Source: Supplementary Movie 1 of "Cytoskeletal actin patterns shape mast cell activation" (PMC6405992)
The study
The authors use high-resolution live microscopy to follow the cortical actin network of rat basophilic leukemia cells (RBL-2H3, a model mast cell line) while they are activated through their IgE receptors (FCεR) by contact with coated glass.

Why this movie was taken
It is part of the basic description of actin during activation, with no drug added. One representative living cell stably expresses Lifeact-citrine, which labels filamentous actin (shown in grey; brighter means more labelled F-actin in the imaged layer). The cell is on glass coated with TNP-BSA and IgE and is seen in the xy plane at its basal face, by extended TIRF structured illumination microscopy (eTIRF-SIM), which images only about the first 100 nm above the glass. Both panels show the same cell and recording: the left is displayed so that faint actin structures are visible, the right so that bright ones are. The printed clock runs from 00:00 to 42:30, read as min:s, or about 10 s per frame over 256 frames. Scale bar 10 µm.

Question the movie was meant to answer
How does the cell's contact with the glass, and the arrangement of F-actin within it, change over time after contact, if at all?

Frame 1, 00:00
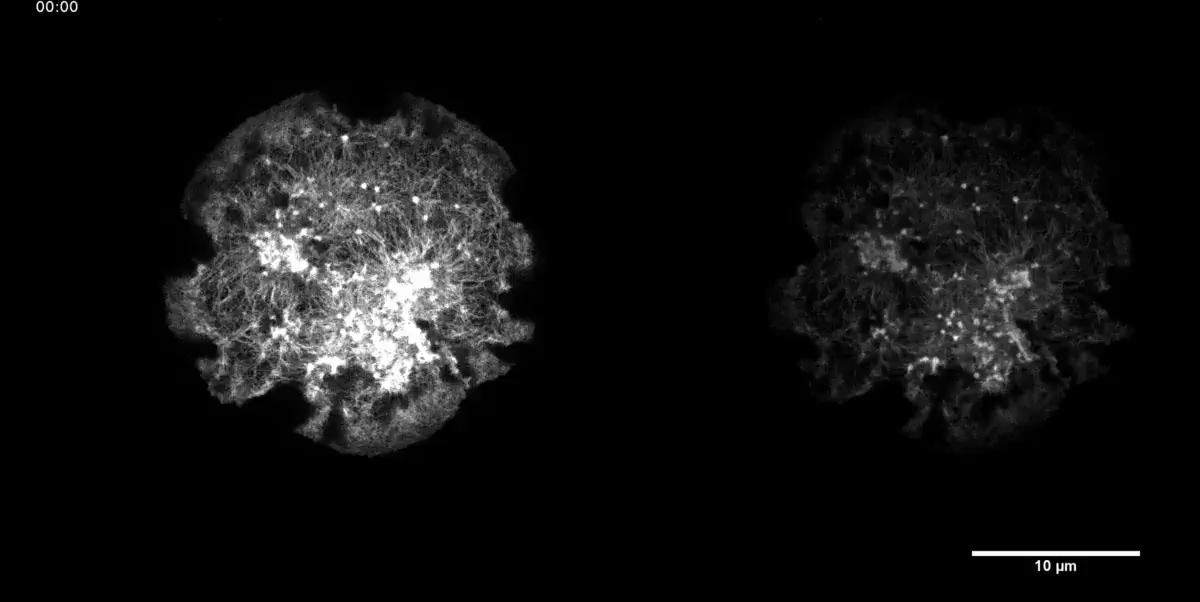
The RBL-2H3 mast cell is meeting its antigen as a surface. IgE held by its FcεRI receptors binds TNP on the glass, and clustered receptors signal through Lyn and Syk to calcium, degranulation and actin regulators. In mast cells generally, Arp2/3-driven branched actin pushes the edge outward during spreading, while formins and myosin II build and tension the cortex, a thin filament mesh under the membrane that granules must pass to fuse. Lifeact-citrine reports the F-actin within about 100 nm of the glass, so the movie tests how contact and cortex change together.

At clock zero the cell has already touched down and is probably still spreading, since its footprint is about 21 µm across but deeply notched. Broad, faint, fine-textured lobes at the margin look like lamellipodia, and the notches are places where membrane has not advanced or is not close to the glass. Behind them the cortex is a mesh of thin, criss-crossing filaments, some fanning out from the densest region. Actin is concentrated in an off-centre mass and a smaller cluster, which the right panel resolves into many puncta. These could be membrane folds pressed on the glass, endocytic patches, podosome-like adhesions, or the vortices and asters that Arp2/3 nucleation builds in the cortex of adhering HeLa cells [PMC5316839]. One frame cannot separate these.

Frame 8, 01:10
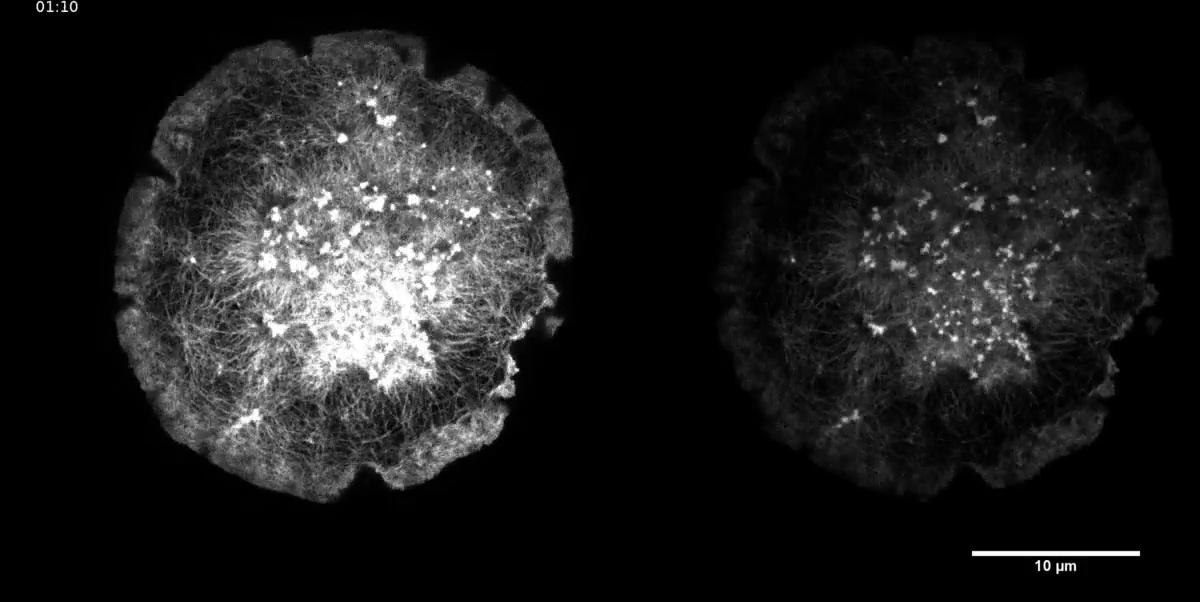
The mast cell is spreading quickly over the antigen surface: its contact widens from about 22 to 28 µm in 70 s, so the edge advances roughly 2.5 µm/min, slowing slightly toward the end. The deep notches mostly fill in the first 40 s, confirming that they were places the membrane had not yet sealed to the glass. Several closing gaps leave actin-dense patches, which favours trapped membrane folds or ruffles as a source of some puncta.

F-actin is also sorting into zones. A fine-textured rim about 2 µm wide, probably Arp2/3-built lamellipodium, now encircles most of the cell, with narrow clefts where it advances unevenly and a ragged sector that lags. Inside it lies a sparser band of resolvable filaments, many running radially from the dense centre. The left cluster breaks up into separate puncta, while the main mass persists off-centre. A cleared cortex for granule release is not evident yet.

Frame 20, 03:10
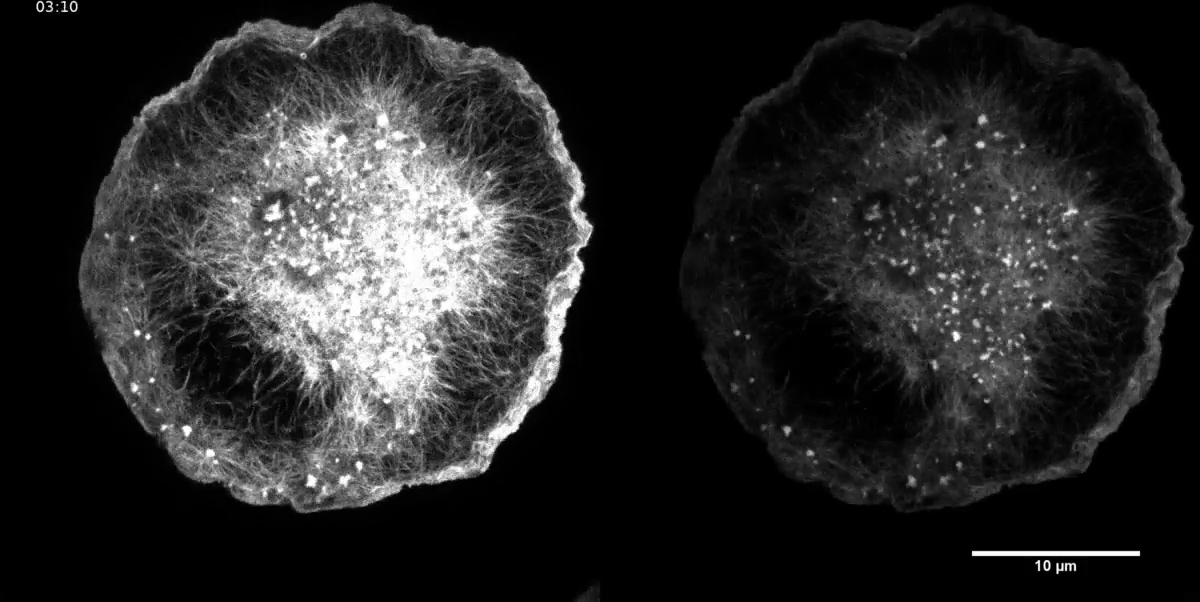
The mast cell is moving from spreading to reorganising its contact. The footprint grows only from about 28 to 30 µm, mostly in the first 40 s, and then nearly stalls as the lagging sector and clefts close. The lamellipodial rim, broad and faint before, compacts into a narrower, brighter, scalloped band, clearest on the formerly lagging side. Protrusion is probably now balanced by membrane tension and retrograde flow, though ruffling could also thicken the rim.

Behind it, the filament band becomes sparser and more radial as the dense central mesh broadens. Small asters, foci with radiating filaments, appear transiently, probably local nucleation or clustering sites. From about 02:50 one sector between centre and rim loses most of its mesh, while the adjacent rim widens inward and gains puncta. Short filaments still resolve there, favouring real cortical thinning over membrane lifting. It could ease granule access, but fusion is not reported here.

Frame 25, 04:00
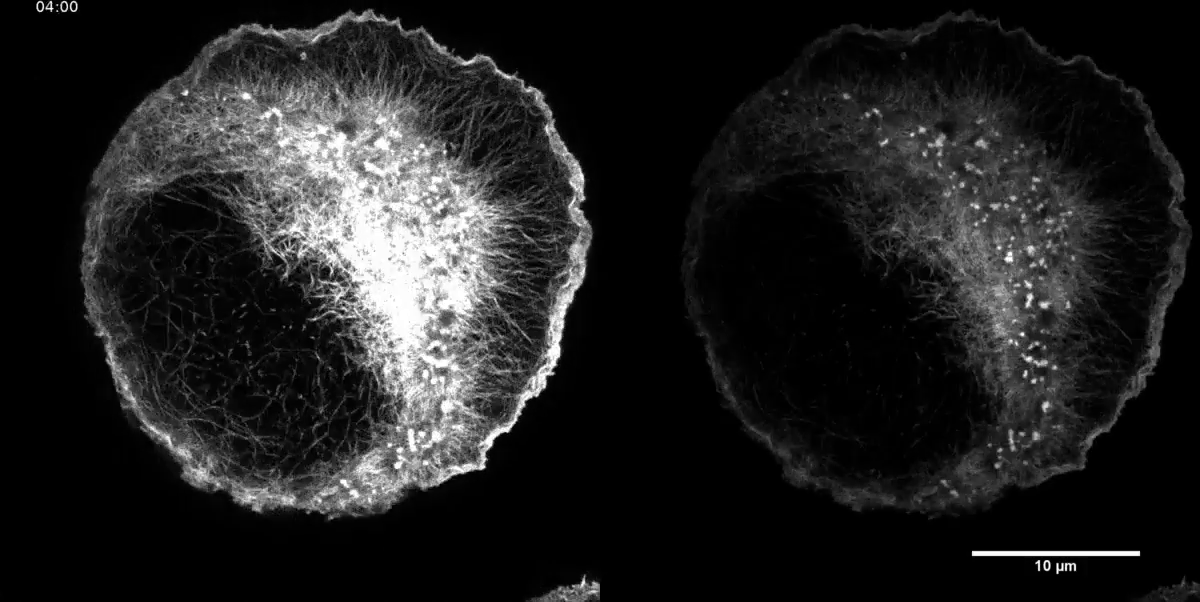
The mast cell is now clearing its basal cortex on a large scale without enlarging its contact. The footprint stays near 30 µm while the thinned sector roughly doubles in width, from about 6–7 to 12–13 µm, swallowing a neighbouring aster, so clearance is asymmetric rather than central. The dense mesh recedes about 4 µm in 50 s, leaving a coarse, frayed border, and its puncta now lie mainly in the remaining crescent. The border moves at 4–5 µm/min, yet trackable puncta in the crescent drift outward at only about 0.1 µm/min, and mesh fills an adjacent, formerly sparse sector. Local disassembly behind and assembly ahead therefore explain the front better than bulk myosin-driven flow, although puncta anchored to the glass could resist a flow. In RBL cells elsewhere, travelling actin waves likewise arise from Arp2/3 puncta that assemble and disassemble in turn without moving [PMC11378572].

The cleared cortex quickly begins rebuilding: scattered short filaments at 03:30–03:50 give way by 04:00 to longer, curved, crossing ones, especially near the rim. This favours unbranched, perhaps formin-driven growth, and the resolved filaments argue against broad detachment. The lamellipodial rim also narrows, consistent with waning protrusion.

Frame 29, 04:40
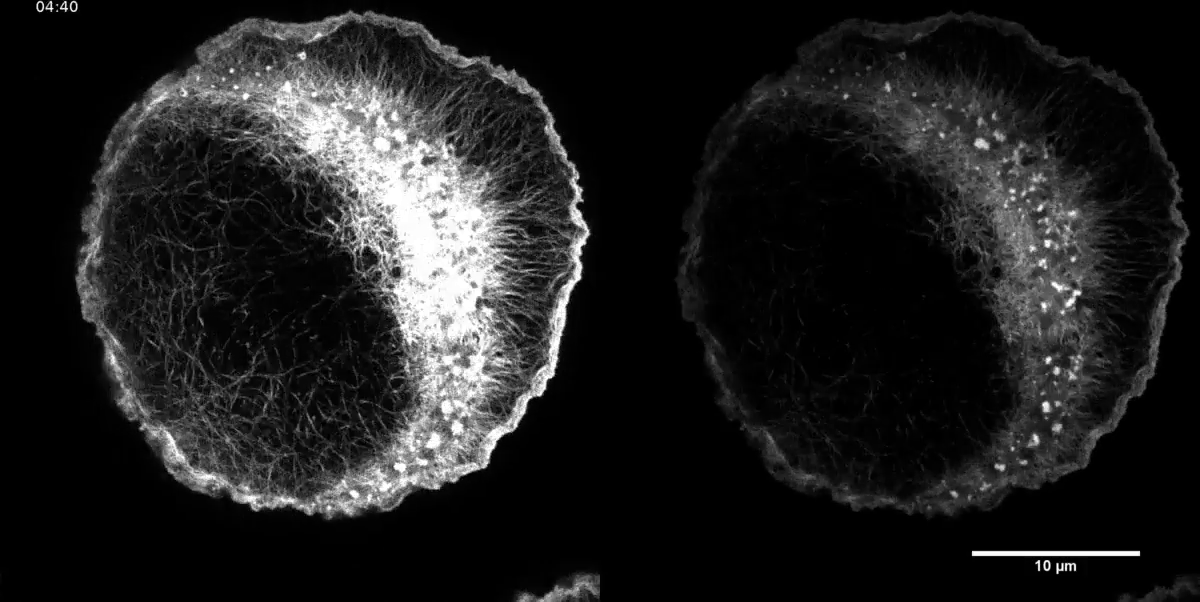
The mast cell is carrying clearance across its basal cortex as a moving front while rebuilding behind it. The dense crescent's inner border retreats steadily, by up to about 5 µm in 40 s, and the clearing extends into the formerly mesh-filled shoulder of the crescent. The outer margin advances only 1 to 2 µm, so the crescent narrows and loss at its rear outpaces gain ahead. Puncta now sit mostly in its outer half, closer to the radial filaments.

Position now reads like time since clearance: just behind the border lie mainly short fragments, whereas older cleared cortex near the far rim holds longer, curved, overlapping filaments. Severing, perhaps by cofilin, followed by formin-driven regrowth would fit. This ordered sequence strengthens the travelling-wave explanation over simple contraction, although myosin may fray and pull the border. The footprint stays near 30 µm with its rim intact, so clearance is not caused by retraction of the contact.

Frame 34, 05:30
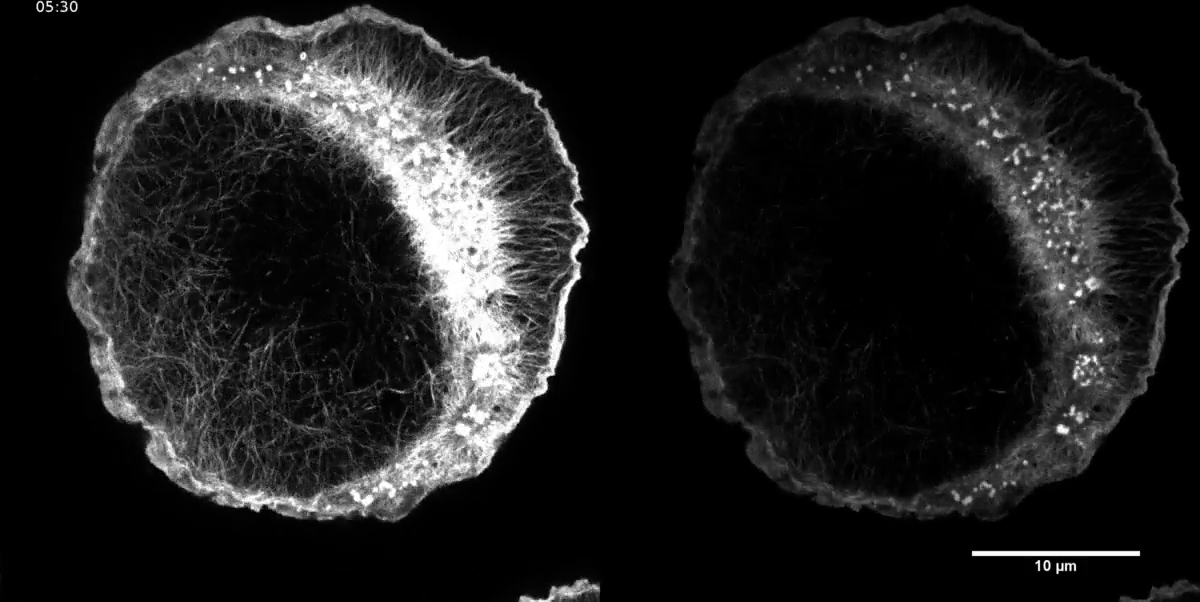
The mast cell is turning its one-sided clearing into a broad, nearly central one. The crescent's inner border moves outward another 2–4 µm, slower than before, and its frayed filaments disappear by about 05:20, leaving a smoother edge. The clearing now spans roughly 20 µm and is bounded by a lopsided actin ring, reminiscent of the ringed contacts of T cells. The radial filaments ahead of the crescent persist, so loss is still concentrated at its rear.

Cortex cleared earliest gains a denser mesh of long filaments, while the newest clearing stays sparse, which supports delayed regrowth. Most individual filaments differ every 10 s, implying fast turnover or movement.

Puncta multiply within the crescent and one group opens into a rosette about 2 µm wide, which argues against trapped folds. They probably are Arp2/3-nucleated actin patterns: in the study's two-colour recordings such puncta carry the Arp2/3 subunit p16, and similar vortices and asters in HeLa cells did not resemble podosomes [PMC5316839]. The rim beside the oldest clearing widens and bulges outward by about 0.5–1 µm, so protrusion has probably resumed locally rather than waning everywhere.

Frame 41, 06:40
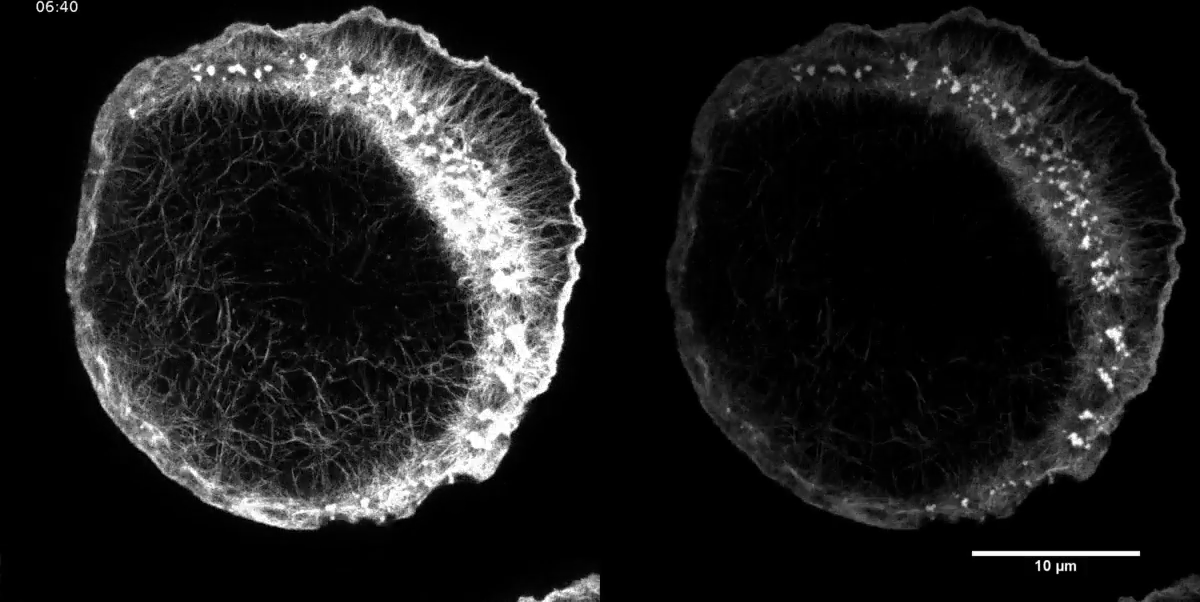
The mast cell's clearing front is slowing as the actin crescent narrows toward the margin. Over 70 s the inner border moves outward only about 1.5–2 µm, and the crescent's outer boundary gains still less, so the dense band thins while the radial filaments ahead of it persist. The wave may be running out of cortex to move into, or assembly and loss may be approaching balance.

Within the crescent, small separate puncta give way to fewer, larger irregular clumps, probably by merging or by selective growth. The rosette loses its form within about 30 s, whereas the clumps as a group drift outward at only about 0.1 µm/min. Rapid remodelling in place fits patterns maintained by local nucleation better than structures carried by the front.

The cleared cortex stays occupied by changing filaments, which by 06:40 look sparser and coarser, so regrowth is not simply cumulative; bundling or pruning could explain this. The older rim beside it loses its scallops and creeps outward by about 0.5–1 µm in places, while a small notch opens near the crescent's lower end. The contact therefore creeps up only slightly, to about 31.5 µm.

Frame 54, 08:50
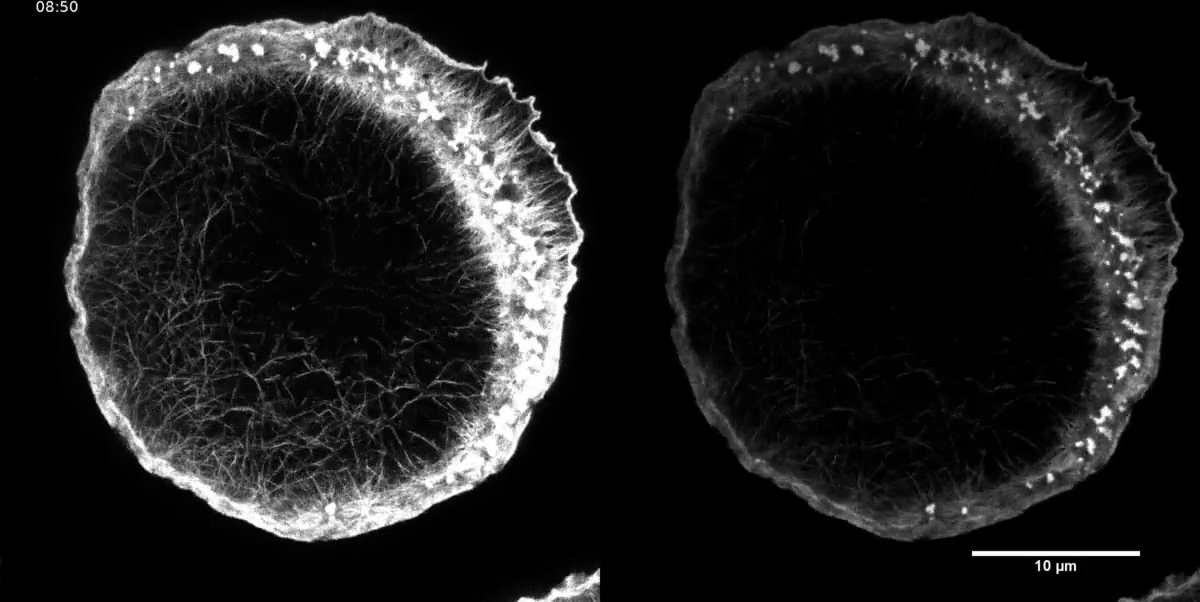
The mast cell's clearing front is still advancing, but has slowed further: the crescent's inner border moves outward only about 1.5–2 µm in 130 s, roughly half the previous rate. Individual puncta drift outward only about 0.2 µm in that time, so the border is passing them rather than carrying them, as a wave nearing its limit would. The radial-filament zone ahead shrinks as the band occupies it. Fine filaments fringe the band's inner border again, perhaps remnants of disassembly or new growth into the clearing.

The margin changes unevenly. The lower notch fills by about 08:10 and the lower edge advances slightly, while the rim ahead of the crescent draws in by about 0.5 µm and buckles into small folds from about 07:40, suggesting local slack or inward pull. On the oldest cleared side the rim narrows, so the clearing now spans about 24 µm within a footprint of about 32 µm.

Filament density there fluctuates without net recovery, implying continued turnover. Some puncta in the band keep their positions for minutes while their outlines change, so these are lasting sites of assembly rather than brief flashes.

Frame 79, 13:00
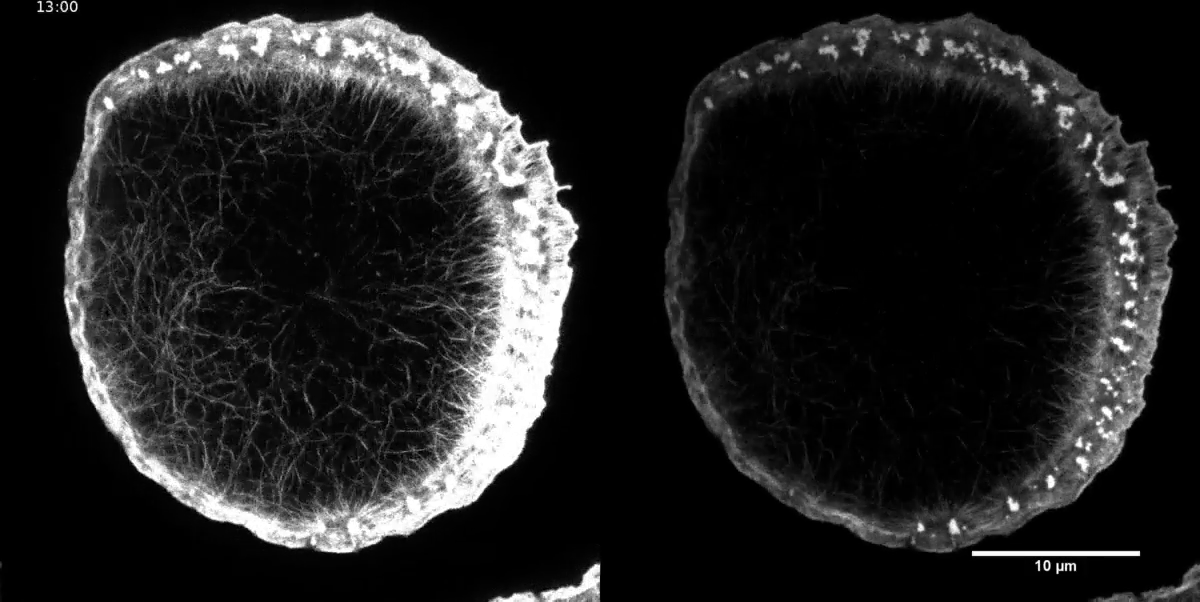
The mast cell's clearing reaches its greatest extent and then holds it. Early in this interval the actin band's inner border still moves outward by about 1.5–2 µm along the upper flank, mostly before 11:00, while lower on the same flank it creeps inward by about 1 µm. The cleared area therefore changes little after 10:40, at about 24 by 27 µm. The travelling wave has largely become a standing peripheral ring, still lopsided, perhaps because assembly and disassembly there now balance. The ring also gains F-actin, since basal Lifeact signal rises by nearly a fifth.

The border remains active. From about 10:10 it grows a brush of filaments pointing into the clearing, and by 13:00 filaments cross the formerly emptiest centre, some converging on a small aster. Such elongated, oriented filaments favour new, perhaps formin-driven growth over remnants of disassembly, although myosin could also align them.

Ahead of the band, the buckled upper flank draws inward by about 0.5–1 µm, its folds sharpening into short spikes as the radial-filament zone shortens. Local retraction or tension is likely, so the zone is not shrinking only because the wave advances. The lower edge gains about 0.5–1 µm, keeping the footprint near 32 µm. Puncta persist as a peripheral arc while individual clumps change shape.

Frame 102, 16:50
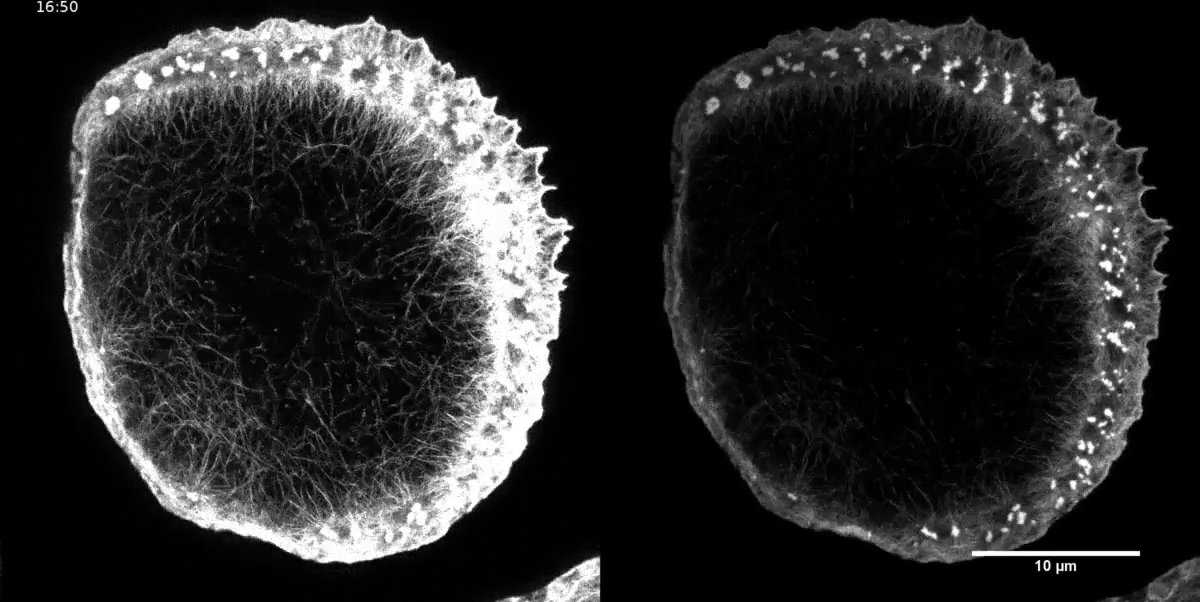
The mast cell's clearing has stopped expanding, and along one flank its actin ring is already thickening back inward. At the right shoulder the inner border extends about 2–2.5 µm into the clearing, creeping in from about 14:00 and faster after 16:10, as its filament brush becomes a dense, crossing mesh. Basal Lifeact signal keeps rising, by roughly another sixth, so the ring is probably gaining filaments rather than only spreading them. Elsewhere the border moves less, and the centre stays sparse: its small aster does not last, and filament density fluctuates without net recovery.

Outside this thickened mesh, the folded margin turns into a row of pointed tips joined by concave arcs, spreading up the flank, while the edge there draws in by about 0.5 µm. This shape suggests adhesion-anchored points holding membrane under contractile tension, which favours pull over slack. The lower edge still gains about 0.5 µm, so the footprint stays near 32 µm.

Puncta also diverge: those on the retracting flank become smaller and more scattered, whereas two at the upper left become larger and rounder and last over two minutes. Throughout the band the trackable puncta show no net inward drift, so local assembly explains the thickening better than inward flow.

